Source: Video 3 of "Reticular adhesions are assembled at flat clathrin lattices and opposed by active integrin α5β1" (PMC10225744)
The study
The authors use cultured human cells to examine how reticular adhesions (adhesions containing integrin αvβ5 but lacking usual focal adhesion markers) relate to flat clathrin lattices, large and long-lived clathrin structures at the cell membrane found at the same places.

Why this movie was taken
New reticular adhesions rarely form spontaneously, so U2OS cells on glass were treated with Cilengitide, an integrin αvβ5 inhibitor, for 15 min to clear existing structures, then washed and filmed live. The caption gives 10 µM; the methods give 1 µM for washouts. Both proteins are tagged at their own genes: AP2-GFP marks the clathrin adaptor AP2, a proxy for clathrin, and ITGB5-mScarlet marks integrin β5. TIRF shows only the membrane near the glass. One small, enlarged field with channels merged; magenta is probably integrin β5 and white probably overlap with AP2, but no colour key is given. One frame per 30 s; clock 0.0 to 35.5 min. No scale bar.

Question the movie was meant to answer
After washout, how do the integrin β5 and AP2 signals change over time, and how are they related in space and time?

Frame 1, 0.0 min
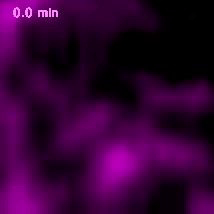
The basal membrane of this U2OS cell holds on to the glass partly through integrin αvβ5, which binds vitronectin, a serum protein that coats culture surfaces. In reticular adhesions αvβ5 clusters without the usual focal adhesion partners, and other work places these clusters with flat clathrin lattices. There the adaptor AP2 links clathrin to membrane lipids and cargo, in assemblies that last far longer than the pits that bud off within a minute or two. Cilengitide mimics the RGD motif and blocks ligand binding, so washing it out lets αvβ5 engage again. The experiment can then ask whether integrin or AP2 gathers first, or whether they build up together.

At the start, the membrane appears largely cleared of such structures. The presumed integrin β5 signal is weak, blurred and uneven, with a few brighter patches but no sharply bounded cluster, and no clear AP2 overlap stands out. The receptor is therefore still present near the glass, probably as mobile, unclustered αvβ5. The brighter patches could instead be leftover adhesion, integrin in vesicles just above the membrane, or membrane lying closer to the glass. Faint AP2 could also be hidden by the display scaling in this merged view.

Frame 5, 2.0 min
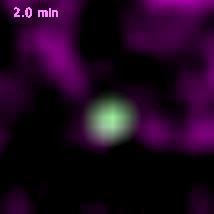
A clathrin-coated structure begins to assemble on the basal membrane: AP2 is first faintly detectable at 1.5 min, within an integrin β5 patch, and by 2.0 min it forms a bright, compact spot. AP2 is probably being recruited from the cytosol by PI(4,5)P2 and cargo and is bringing in clathrin; a rise within about 30 s fits the speed of coat nucleation known from other work.

Integrin β5 does not build up to match. At 2.0 min it overlaps the AP2 spot but is no stronger than the brightest patches elsewhere. The patch at or beside this site was, however, the strongest in the field at 0.5 min and again at 1.5 min, as AP2 appeared, with a weak interval at 1.0. A small group of αvβ5 may therefore have marked the site, although similar patches come and go in every frame and one coincidence cannot show that it seeded the coat. Patch turnover also makes leftover adhesion an unlikely explanation for the signal at the start.

A short-lived endocytic pit would look the same at this stage; persistence and later integrin enrichment would favour a flat lattice.

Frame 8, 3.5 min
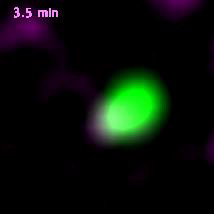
The clathrin-coated structure has lasted and grown rather than budding off: AP2 persists at this site through 3.5 min and is now brighter and broader than at 2.0 min. Growth was not smooth. At 2.5 min AP2 was dimmer and stretched into two lobes, then became compact and bright by 3.0 min. A second coat may have nucleated beside the first and merged with it, or the first may have partly disassembled before growing again; these blurred spots cannot separate the two. About two minutes of persistence is still within reach of a slow endocytic pit, so a flat lattice is more plausible but not established.

Integrin β5 lags behind AP2. It overlaps only one edge, and that edge differs between frames, so no stable αvβ5 anchor is evident yet. The overlap at 3.5 min is stronger than at 3.0 min and may be the first enrichment. Nearby β5 patches have faded, but bleaching or fluctuation could explain this as well as recruitment into the coat.

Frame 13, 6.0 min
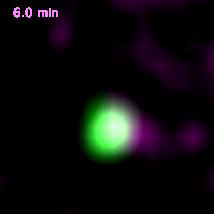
Integrin β5 now concentrates within the clathrin-coated structure, about 3.5 min after AP2 first appeared there. The overlap is still confined to one side at 4.0 and 4.5 min, spreads across the AP2 spot at 5.0, and is strongest and centred at 5.5. β5 patches elsewhere also brighten at 5.5, but by 6.0 they fade while the overlap stays strong, so this is probably real enrichment. The coat may be capturing mobile αvβ5 through its adaptors, with vitronectin binding helping to retain it. This order favours AP2 first, although β5 is still off-centre at 6.0 and not yet a settled cluster.

The growth I described at 3.5 min did not last: AP2 dimmed sharply by 4.0 and then recovered in a more compact form. AP2 has occupied the site for 4.5 min, longer than a typical pit, but 30 s sampling cannot exclude successive coats at one hotspot. A second, faint AP2 spot beside it, seen only at 5.5, was probably a short-lived coat.

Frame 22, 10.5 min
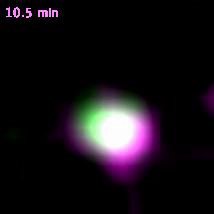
Integrin αvβ5 has now consolidated into a dense, persistent cluster at the clathrin-coated structure, probably a nascent reticular adhesion. β5 rises sharply to a bright core within AP2 by 7.0 min, and from 7.5 min it lies consistently toward one side. By 10.0 and 10.5 min it extends past the AP2 edge, so αvβ5 may be adding to the adhesion beyond the coat, perhaps held there by vitronectin.

At 8.0 min AP2 halves and stretches away from the cluster while β5 barely changes, which a loss of focus would not explain. Part of the coat may have disassembled or budded, leaving the integrin behind. AP2 is strong again by 8.5 min, so the retained αvβ5 may help re-recruit the coat. At 9.5 min, by contrast, AP2 and β5 both fall by about half and return together within 30 s. A brief lift of the membrane from the glass, or a focus change, explains that better than simultaneous loss and rebuilding.

AP2 at this site for about nine minutes, now with lasting β5, makes a flat lattice much more likely than a single pit. Other work finds that αvβ5 gripping a stiff substrate stalls budding (PMC6148028), which would fit this order of coat build-up followed by integrin and persistence. Successive coats at an integrin-anchored hotspot remain possible. The saturated core hides any further accumulation.

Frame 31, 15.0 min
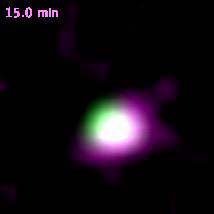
The clathrin-coated structure and its αvβ5 cluster persist together while both keep fluctuating. At 11.0 min AP2 grows strongly on the side away from the integrin while β5 stays nearly constant, so coat was probably added at that edge. A further lobe appears on another flank at 11.5 and is gone by 12.0, probably a short-lived piece of coat.

At 12.5 and again at 13.5 min AP2 and β5 dim together, each by about half, and recover at least in large part within 30 s. The separate AP2 spot nearby also weakens at 13.5. The membrane probably lifted briefly from the glass or focus shifted, so these dips need not mean that coat was lost. At 14.5 the change is different: β5 loses about half its signal while AP2 falls only slightly, and β5 returns by 15.0. Loosely held αvβ5 can therefore probably leave and rejoin without the coat coming apart.

Integrin β5 sends faint extensions outward at 14.0 and 15.0, suggesting that the adhesion is spreading, though these extensions change between frames. The separate AP2 spot, without detectable β5, is present at 13.0 and 13.5, lies against the structure at 14.0 and is no longer distinct by 14.5. It may have budded, disassembled or merged. AP2 at the main site for over 13 min further favours a flat lattice.

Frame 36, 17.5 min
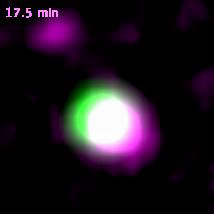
The clathrin-coated structure and its αvβ5 cluster have probably grown together, through fluctuations rather than steadily. After both contract at 15.5 min, AP2 expands within 30 s, mostly away from the integrin, consistent with fast coat addition at one edge. AP2 then stays broad through 17.5. Integrin β5 follows unevenly, spreading across more of the coat at 16.5, shrinking to a smaller core at 17.0, then widening again by 17.5. The enlarged lattice may offer αvβ5 more docking sites, but focus changes could contribute.

The outward β5 extensions return at 16.5 and are mostly gone by 17.0, so they look more like mobile receptor than the adhesion spreading I suggested at 15.0. The persistent offset between the proteins could also partly reflect channel misalignment, which weakens my claim that adhesion extends beyond the coat.

A bright β5 patch without detectable AP2 lies nearby at 17.5. Patches occupied the same place at about 2.0–4.5 min and again at 9.0–10.0, while most of the surrounding membrane was dark. This neighbouring spot therefore seems to collect αvβ5 repeatedly, either as a transient adhesion or as a recurring vesicle position. One frame cannot yet make it a lasting adhesion.

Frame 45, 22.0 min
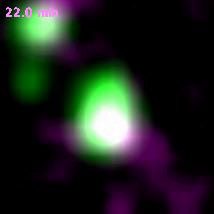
The αvβ5 cluster keeps a core of coat while the surrounding clathrin lattice turns over within minutes. At 18.0 min AP2 shifts away from the integrin without enlarging, then covers it again at 18.5. A bright adjoining lobe of coat without detectable β5 forms by 19.0, shortens by 19.5 and is largely gone by 20.0. Faint AP2 spots near its former tip at 20.0–20.5 could be shed pieces or independent coats. Only a compact core shared with β5 remains at 21.0, so the growth seen at 17.5 did not last. AP2 extends again at 21.5–22.0, probably through renewed coat assembly at the edge. The proteins nearly coincide at 21.0 but not at 18.0 or 20.0, so fixed channel misalignment cannot explain all of their offset.

The neighbouring β5 patch returns in most frames and brightens at 21.0. AP2 is first detectable there at 21.5, beside β5, and is bright and overlapping by 22.0. Here clear β5 preceded AP2 by several minutes, unlike the main site, where AP2 built up before lasting β5 enrichment. Coat may have nucleated where αvβ5 already gathered, but two AP2-positive frames cannot establish a second flat lattice. A fainter AP2 spot without clear β5 persists between the two sites from 20.5 to 22.0 and is probably an ordinary coat.

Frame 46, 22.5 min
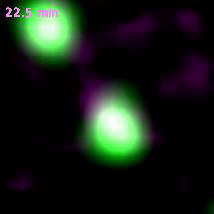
The main structure loses signal from both partners within 30 s, and αvβ5 falls at least as much as the coat. The AP2 lobe that had extended toward the neighbour by 22.0 min is mostly gone and the remaining coat is compact. β5 falls by about 40% and its dense core nearly disappears, leaving weaker integrin within the coat and a faint skirt on the edge facing the neighbour. AP2 now reaches past β5 on the opposite side. Coat was probably lost on one flank while some αvβ5 dispersed or was taken up. A brief membrane lift could contribute, although AP2 brightens at the neighbouring site in the same frame. The consistent one-sided β5 position I described at 10.5 min is not a fixed polarity of the adhesion.

At the neighbouring site, AP2 becomes brighter and broader around overlapping β5, so coat is probably still assembling where β5 was detected first. Its AP2 spot shifts in the same direction as the main coat, so drift may explain part of the changed overlap. Three AP2-positive frames still fit an ordinary endocytic pit. The faint AP2 spot beside it has vanished, by disassembly, budding or merging.

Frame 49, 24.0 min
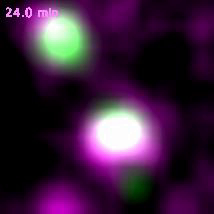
The main adhesion-lattice pair keeps its shared core while αvβ5 fluctuates around it, and may be gaining integrin. β5 fills more of the coat at 23.0 min, contracts to one side at 23.5, then by 24.0 becomes intense and extends past AP2 on the side away from the neighbouring site. AP2 stays compact, so coat growth does not explain the gain. Mobile αvβ5 may be joining around the core, but β5 brightens across the field at 24.0, so part of the rise could be background or focus.

At the neighbouring site, AP2 dims sharply at 23.5 min while β5 stays bright beside it; the main coat does not dim to match, so this is probably local coat loss. AP2 recovers by 24.0, slightly nearer the main structure, with β5 now on its opposite flank. This resembles the main site's early instability and fits either a young lattice or successive pits.

A faint AP2 spot beside the main structure at 24.0 could be a new coat or a shed piece.

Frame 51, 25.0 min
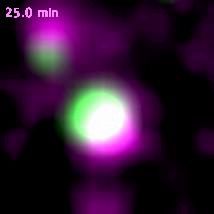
The neighbouring site loses most of its clathrin coat a second time while keeping αvβ5, so integrin there seems to outlast individual rounds of coat assembly. AP2 brightens and broadens at 24.5 min, then within 30 s shrinks to a dim spot nearer the main structure. β5 stays on the far flank, little changed. After the similar drop at 23.5 min, this favours repeated pits or an unstable young lattice over a mature flat lattice.

At the main site, coat expands on several flanks by 24.5 min. By 25.0 about a quarter of its AP2 signal is gone, all from the flank away from the neighbour, while the neighbour-facing flank strengthens. The coat has therefore probably been lost on one side and kept or added on the other, though a shift between channels could exaggerate this. The β5 fringe beyond the coat retracts at 24.5 and returns on the far side by 25.0, so the gain I suggested at 24.0 was probably fluctuation around a persistent shared core. The faint AP2 spot beside it becomes continuous with the coat at 24.5 and is gone by 25.0; it may have merged, disassembled or budded.

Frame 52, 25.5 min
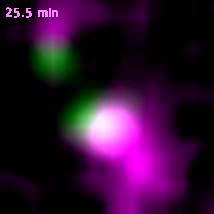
The main adhesion loses much of its clathrin coat within 30 s while keeping a dense αvβ5 cluster. AP2 falls by about 40% across the shared core and most strongly on the flank facing the neighbour, so the coat kept there at 25.0 min was temporary. β5 stays bright and AP2 at the neighbouring site does not fade to match, which points to local disassembly or budding rather than a focus change. As at 8.0 min, integrin outlasts part of the coat, probably because vitronectin holds it; residual AP2 could seed regrowth.

β5 also extends from the cluster, away from the neighbour, as a bright AP2-poor arm that fades into diffuse signal. It could be mobile αvβ5 joining the adhesion, receptor released from the coat, or an integrin-carrying vesicle or tubule. Earlier extensions retracted, so one frame does not show adhesion growth.

At the neighbouring site β5 weakens and overlaps only one edge of the dim AP2 spot, so its integrin is less firmly retained than I suggested.

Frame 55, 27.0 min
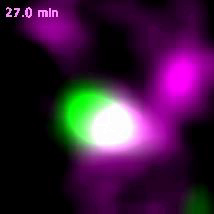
The main αvβ5 cluster regains its clathrin coat, strengthening the idea that the retained adhesion supports repeated coat assembly. AP2 begins recovering within 30 s, at 26.0 min, on the flank facing the neighbour and in a small lobe beside it. By 26.5 a bright coat overlaps much of β5, and at 27.0 AP2 again extends beyond the intense shared core. Residual AP2 could have seeded this regrowth as much as αvβ5 did. The small lobe is no longer distinct by 26.5, through merging, budding or disassembly.

The β5 arm is weaker at 26.0 and gone by 26.5, so it was transient rather than adhesion growth. A bright β5 patch without detectable AP2 appears on another side at 27.0, joined to the cluster by weak signal; one frame cannot distinguish a vesicle from clustering receptor.

At the neighbouring site, an AP2 spot lies farther from the main structure at 26.0 and is gone by 26.5, while β5 stays at moderate strength through 27.0. This favours short-lived coats there over a maturing lattice, but αvβ5 outlasts them.

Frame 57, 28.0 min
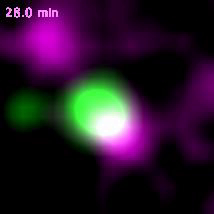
The main clathrin-coated structure keeps its link to αvβ5 through another fluctuation, but the integrin recovers less fully than the coat. AP2 and β5 both dim by about 40% at 27.5 min. Much of the diffuse β5 around them fades too, so a brief focus change or membrane lift is as plausible as disassembly. By 28.0 AP2 is bright and broad again, whereas the overlap with β5 is smaller than at 27.0 and β5 lies mainly at one edge, reaching past the coat. Some loosely held αvβ5 has probably dispersed or been internalised while a retained fraction stays with the coat. Coat area and integrin content therefore do not always change in step on this timescale.

At the neighbouring site β5 brightens by 28.0 although no AP2 is detectable there. This is the place that lost its coat after 26.0, so αvβ5 there persists, or regathers, without a visible coat.

The other AP2-free β5 patch, seen at 27.0, weakens by 27.5 and only weak signal nearer the field edge remains at 28.0, which favours mobile receptor or a vesicle over a new adhesion. Faint AP2 spots elsewhere, each seen in one frame, are probably ordinary short-lived coats; the newest, beside the main structure at 28.0, has no clear β5.

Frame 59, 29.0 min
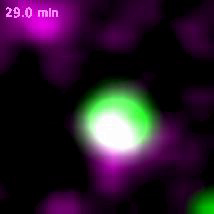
The clathrin coat nearly separates from the αvβ5 cluster and then covers it again within a minute, suggesting that the retained integrin helps determine where coat reassembles. At 28.5 min AP2 becomes smaller and dimmer on the side away from β5, while β5 stays dense and touches it only along a narrow border. By 29.0 AP2 is bright and broad again, now displaced toward the integrin, and shares a much larger core with it. Coat was probably lost on the far flank and rebuilt over αvβ5, though a coat sliding along the membrane, or a brief shift between channels, could contribute. The weaker integrin recovery I noted at 28.0 was therefore temporary.

A weak β5 tail at 29.0 resembles earlier transient extensions. At the neighbouring site β5 persists without detectable AP2, weaker and displaced at 28.5, then brighter by 29.0. It behaves as a fluctuating cluster or as vesicles moving near one place, rather than a fixed plaque. The faint AP2 spot beside the main structure lasts to 28.5 and is gone by 29.0, while another appears at the opposite field edge without clear β5; both are probably ordinary coats.

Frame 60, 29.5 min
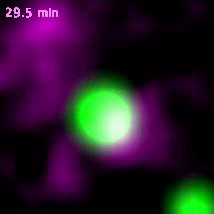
The αvβ5 cluster loses much of its density within 30 s while the clathrin coat stays largely intact, the reverse of episodes such as 25.5 min, when integrin outlasted the coat. The intense shared core of 29.0 shrinks to a weaker overlap on one flank, beside a diffuse β5 fringe, while AP2 remains bright and compact. Focus loss is unlikely, since AP2 holds and diffuse β5 strengthens elsewhere. Some αvβ5 probably unbound vitronectin and dispersed, or left in a vesicle, while the coat kept the rest. Neither protein is therefore a fixed scaffold here, which weakens my suggestion at 29.0 that retained integrin guides coat reassembly.

The main coat and the AP2 spot at the field edge shift in the same direction by similar amounts, so drift or a channel offset may explain part of the changed overlap. The edge spot, now brighter and still without clear β5, is probably an ordinary coat growing or coming into view. The β5 tail is gone, as with earlier transient extensions.

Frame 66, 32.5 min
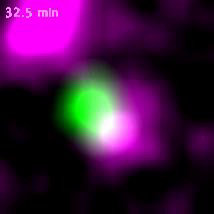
The main αvβ5 cluster regains its density and again stays while the clathrin coat remodels around it, so the integrin loss at 29.5 min was temporary. Overlap strengthens through 30.5, then at 31.0 AP2 dims into two lobes with β5 concentrated between and beside them. By 31.5 a bright coat covers the integrin again, which partly restores the idea that retained αvβ5 helps place reassembling coat. AP2 then shifts off the cluster and shrinks by 32.5, leaving dense β5 that meets it along a narrow border, probably through coat loss on the integrin side.

The neighbouring site becomes the strongest αvβ5 accumulation in the field. Its β5, weakest at 30.0–30.5, more than doubles at 31.0 beside a last AP2 spot. AP2 is nearly gone by 31.5, yet β5 is intense and broad by 32.5. The main cluster and membrane elsewhere do not brighten to match, so focus alone is unlikely. Integrin can thus build up here without a visible coat. This would fit an AP2-poor adhesion: other work shows αvβ5 scaffolds exchanging clathrin for focal adhesion proteins (PMC10920918). With no focal adhesion marker, a β5-rich endosome or an adhesion entering from outside the field would also fit. The AP2 spot opposite is nearly gone by 30.0, as expected for an ordinary short-lived coat.

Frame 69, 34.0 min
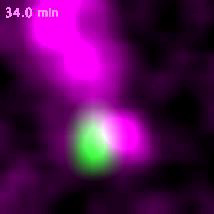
The αvβ5 cluster stays nearly in place while the clathrin coat reassembles over it and then withdraws to another flank, as expected if retained integrin is the steadier partner. AP2 spreads back across β5 by 33.0 min, and by 33.5 the two share a large, bright core. Within the next 30 s AP2 falls by about half and lies beside β5, on a different side from 32.5, meeting it along a narrow border. Coat was probably lost over the integrin and kept or rebuilt at one edge, though a shift between channels could exaggerate the separation.

The β5-rich structure at the neighbouring site persists without detectable AP2, then by 34.0 sends a bright arm almost to the main coat. An extension within 30 s could be a β5-carrying tubule or endosome. It could also be an AP2-poor adhesion elongating or becoming visible as the membrane settles on the glass. In another washout movie from this study, elongated β5 bars last over 20 min while the AP2 on them disappears, so β5 without AP2 need not be vesicular. Contact or delivery to the main adhesion is not shown, and slightly brighter diffuse β5 suggests that focus contributes.

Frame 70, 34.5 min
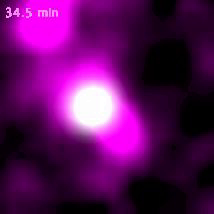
The clathrin coat relocates within 30 s to where the β5-rich arm approached, and the two proteins now share an intense core. AP2 is nearly gone from its 34.0 min position beside the αvβ5 cluster and is bright and compact on the side facing the arm. The older cluster stays in place, now joined to this core, so stage drift cannot explain the move, though a shift between channels could contribute. Coat was probably lost at the old edge and assembled where β5 had just arrived, or existing coat slid there.

The dimmer gap along the arm has changed ends. At 34.0 min it lay next to the main coat; now dense β5 runs from the older cluster around the coat, and the narrow gap lies next to the neighbouring structure, with intermediate β5 still bridging it. Some αvβ5 from the arm may therefore have joined the main adhesion, but retraction alongside independent β5 recruitment would look the same. Coat placement thus does not simply follow the steadier αvβ5 cluster; the saturated core hides how much each protein gained.

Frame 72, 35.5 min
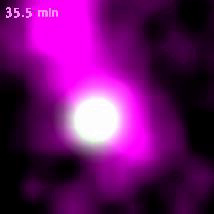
The clathrin coat again covers most of the main αvβ5 cluster and then partly withdraws, so its move toward the arm at 34.5 min was another fluctuation, not a lasting relocation. By 35.0 the shared core is broader and lies over the older cluster; by 35.5 it has shrunk and moved off, leaving dense β5 along that flank. Coat exchange or sliding could explain this, though drift may contribute, since the β5-rich neighbouring structure also shifts at 35.0.

The narrow gap in the arm dims β5 only partly at 35.0, and by 35.5 a broad, bright β5 bridge without detectable AP2 joins the neighbouring site to the main adhesion. The link has strengthened in each frame since 34.0, which makes a real connection more plausible. Two αvβ5 clusters may be merging into one elongated, AP2-poor adhesion with a compact coat on it, or a tubule or membrane-bound αvβ5 may link them; transfer is not shown.

At the movie's end, AP2, which built up first, has shared this site with clustered β5 for about 30 min. This supports joint persistence of a flat lattice and reticular adhesion, although successive coats at one αvβ5-rich hotspot remain possible.

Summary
After Cilengitide washout, integrin αvβ5 can bind vitronectin again, while AP2 links clathrin to membrane lipids and cargo. In this U2OS cell, presumed β5 is initially weak and patchy, without clear AP2 overlap (0.0 min). AP2 appears within a transient β5 patch at 1.5 min and is bright by 2.0. β5 becomes enriched there by 5.5–6.0 and forms a dense cluster by 7.0–10.5, probably because the coat captures mobile αvβ5 and vitronectin helps retain it.

The pair then persists to 35.5 min, but fluctuates. In some frames both proteins dim together by 40–60% and largely recover within 30–60 s (9.5, 12.5, 13.5, 27.5), which fits a brief membrane lift or focus change. In others AP2 falls while β5 stays (8.0, 25.5, 28.5, 34.0), or β5 falls more than AP2 (14.5, 29.5). Those need separate turnover or movement of coat and integrin, so neither is a fixed scaffold.

A neighbouring site collects β5 repeatedly (2.0–4.5, 9.0–10.0, most frames from 17.5). It carries AP2 at 21.5–26.0 and briefly at 31.0. It then becomes a dense, AP2-poor β5 structure (32.5) that extends to the main site (34.0–35.5).

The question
Partly answered. At the main site, AP2 builds up first (1.5–2.0 min), and lasting β5 enrichment follows about 3.5–4 min later (5.5–6.0). The two then share this site for about 30 min, overlapping in a core but often offset (15.0, 25.0, 29.0, 35.5), and their changes are only partly in step. This supports a flat clathrin lattice and a reticular adhesion forming together, with the coat building first. The neighbouring site shows the other order, β5 before AP2, and keeps β5 without lasting coat.

This does not show that AP2 causes β5 clustering: β5 was already at the main site when AP2 appeared, and this is one site. Thirty-second sampling cannot exclude successive coats. Saturated channels hide amounts and exaggerate apparent area, and misalignment may contribute to the offset.

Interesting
1. Coat repeatedly regrows at a retained β5 cluster (25.5–27.0, 28.5–29.0 min). The adhesion may template the lattice, or residual AP2 may seed it. αvβ5 anchorage is known to stall budding (PMC6148028). Regrowth is fairly clear; its cause is uncertain. Faster two-channel TIRF with alignment beads, clathrin labelling and acute Cilengitide after cluster formation could test this.

2. The neighbouring site gathers β5, gains and loses coat (23.5, 25.0, 26.5), then accumulates β5 without it (31.0–32.5). Early αvβ5 may be insufficient for a stable lattice, or the site may be turning into another adhesion type; reticular and focal adhesions can interconvert on one αvβ5 scaffold (PMC10920918). β5 outlasting AP2 there is clear; its identity is not. A focal adhesion marker such as paxillin, an endosome marker and many tracked sites would show which.

3. This AP2-poor structure sends an arm toward the main site by 34.0 min, and the link strengthens to a broad bridge by 35.5. It could be merging adhesions, spreading receptor or an endosomal tubule. The connection is moderately likely; transfer is unproven. Photoactivating β5 there, with paxillin and Rab markers and alternating TIRF and widefield imaging, would test delivery.

